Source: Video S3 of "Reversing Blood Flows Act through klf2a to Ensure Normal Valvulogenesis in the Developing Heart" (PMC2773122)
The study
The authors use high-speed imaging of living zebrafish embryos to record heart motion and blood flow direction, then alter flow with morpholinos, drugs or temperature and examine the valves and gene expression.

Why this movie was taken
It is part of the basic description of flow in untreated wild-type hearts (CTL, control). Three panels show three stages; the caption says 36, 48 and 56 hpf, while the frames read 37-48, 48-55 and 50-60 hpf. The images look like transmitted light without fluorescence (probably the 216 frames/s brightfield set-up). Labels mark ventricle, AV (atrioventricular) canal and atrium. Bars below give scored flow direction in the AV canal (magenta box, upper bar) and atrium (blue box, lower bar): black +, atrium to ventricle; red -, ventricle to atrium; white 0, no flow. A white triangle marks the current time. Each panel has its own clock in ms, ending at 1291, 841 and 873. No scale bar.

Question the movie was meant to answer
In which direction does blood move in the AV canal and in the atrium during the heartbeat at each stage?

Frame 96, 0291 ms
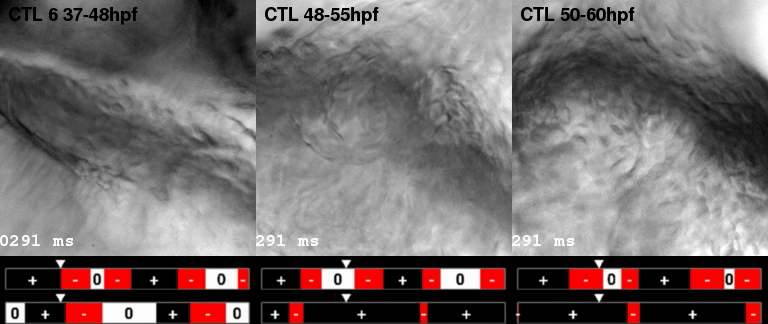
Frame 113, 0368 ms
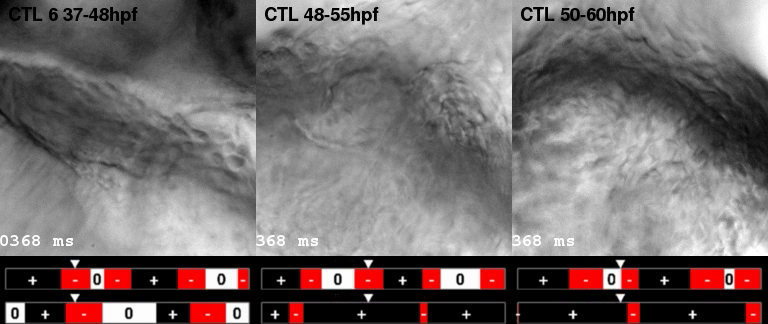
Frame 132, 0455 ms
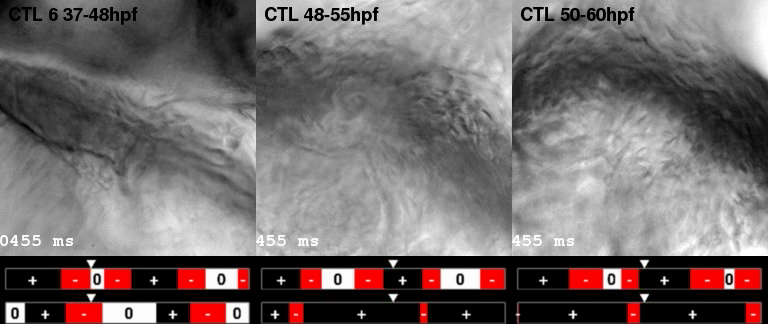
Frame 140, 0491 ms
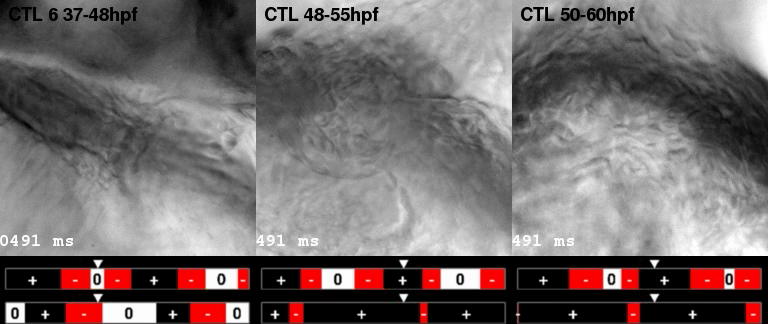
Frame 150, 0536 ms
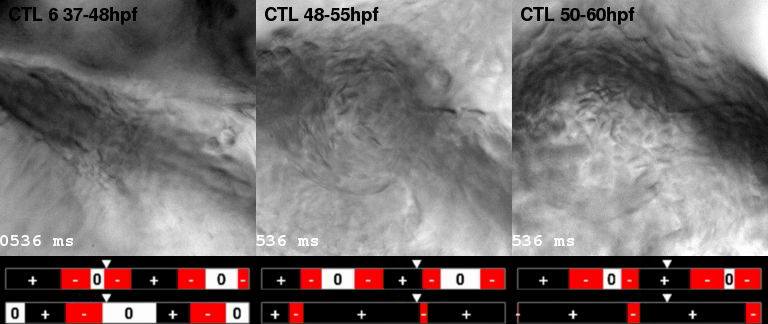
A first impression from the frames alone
Reflux starts at the atrial end of the canal and spreads toward the ventricle, in both beats. Seen: in beat one, cells at the atrial end turn back at about 282 ms while cells nearer the ventricle are still almost at rest. In beat two, the cell nearest the atrium edges back from about 900 ms and deeper cells stream back only from about 940 ms. If ventricular pressure pushed blood through a passive rigid tube, all cells in the tube should turn together. Inference: the stretch between moving and resting cells is losing volume (canal wall contracting and expelling blood backward), or the relaxing atrium draws blood first and the ventricle takes over later. First-step reflux may then be started by canal or atrial mechanics, against my notes, which blamed ventricular contraction alone.

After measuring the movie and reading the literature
Backflow in a young heart starts atrium-side first
In two beats of one 1.5-to-2-day-old zebrafish heart, tracked blood cells between the two chambers did not turn back together: those nearer the atrium reversed first, by about 30 ms in the better-sampled beat, while the wall narrowed in roughly the same order; the cause was not tested.

The cause of the pattern below was not tested: no calcium or force signal, no 3D lumen volume and no second embryo was available.

At 37-48 hpf the zebrafish heart has no valves, and blood pushed into the ventricle partly returns. The first reader thought the return starts at the atrial end and spreads toward the ventricle. The pixels agree, within limits. Kymographs along the canal show nested hooks, the most atrial cells turning first. Of 15 tracks, 9 turn cleanly and 9 of 9 follow this order, with one tie. In beat two, seven cells turn from frame 229.6 to 236.2, about 30 ms over 60 px; beat one has only two turning cells. Four deeper cells did not turn while tracked. The two most atrial tracks were captured by wall texture and are out of order in the lab frame, so the order stands only for the middle stretch.

The canal slides toward the ventricle during reversal, but subtracting wall velocity keeps the order. One pair of cells at the same axial position but different distance from the wall turns together.

Cells that separate along a tube of incompressible blood imply that the stretch between them loses cross-section (inference). The lower wall moves inward earlier on the atrial side, and a rough volume sum gives a similar slope. Against this, the sum runs 2-6 frames late, wall peaks are not monotonic, and the narrowing sweeps about three times more slowly than the reversal. In Video S1 a constriction also travels toward the ventricle, but the authors score no flow while the canal narrows and retrograde flow only later.

The favoured explanation is a squeeze travelling from the canal through the basal ventricle. Atrial suction alone would not separate the cells, and the authors score the atrial box as forward when the canal is already backward. Active or passive, canal or ventricular inlet, cannot be told: the constriction seems to lie on the atrial side of most tracked cells. A ventricle contracting from its AV end would do the same, so the reader's contrast is only partly supported.

Opened figures 1, S1 and S4 reduce flow to regions and time; the gradient was not found. It is expected from known activation at 36-48 hpf, AV canal to outflow, and from simulated wall-driven reversal. Primary papers cited in a review were not opened. What is left as new is a local order of reversal in one embryo.

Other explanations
1. Atrial relaxation draws blood first (about 15% as main cause). For: earliest reversal is atrial. Against: suction on a column of fixed section would turn all cells together; the authors' bars score the atrial box + until about f102/f248 when the canal is already - from about f97/f233. Timing of atrial relaxation was not measured; most of the atrium is outside the frame. Suction with a collapsing canal stays possible.
2. Passive recoil or passive wall movement (about 10%): same kinematics; cannot be separated from contraction here.
3. Whole-tissue translation (under 5%): real, but the order persists in the wall frame.
4. Near-wall or focal layers (about 5%): one pair at the same L but different w turns together; out-of-plane motion not excluded.
5. Tracking error: unlikely; raw kymographs show it and 30 of 30 settings agree.
6. Rigid tube pushed by ventricular pressure alone: rejected by the axial spreading of cells. A ventricle that contracts from its AV end is not rejected and overlaps the preferred reading.

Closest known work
Nearest opened: PMC2430899. Calcium mapping at 36-48 hpf shows a delay at the AV canal, then ventricular activation from AV canal to outflow. Same direction as the wall narrowing and reversal here; it measures calcium, not blood.
PMC3751826 (opened): wall-driven simulation and PIV; contraction of the tube causes reversal through the AV canal at 20-30 hpf. It calls ventricular motion simple contraction; no reversal time by position in the passages read.
PMC5769631 (opened): reversing flow nearly continuous in the canal at 36-48 hpf, with a beating-tube cell model; no reversal order in the passages read.
PMC9409458 (opened): review citing primary work on how AV retrograde flow arises; those originals were not opened and could contain this.
PMC7403774 and PMC11346936: not opened.
Left as new: only the position-by-time order of cell reversal at about L96-156 in one embryo.

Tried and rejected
Dense cross-correlation of the blood band locks onto wall texture, so cell tracks were used; an earlier version returned nothing. Kymographs of the 48-55 and 50-60 hpf panels: not readable. S1 kymographs: constriction readable, cell reversal not. S4, S6, S7: viewed, no tracking attempted. Two atrial-most tracks (L180-200) left out of the slope because they were captured by wall texture; in the lab frame they are out of order.

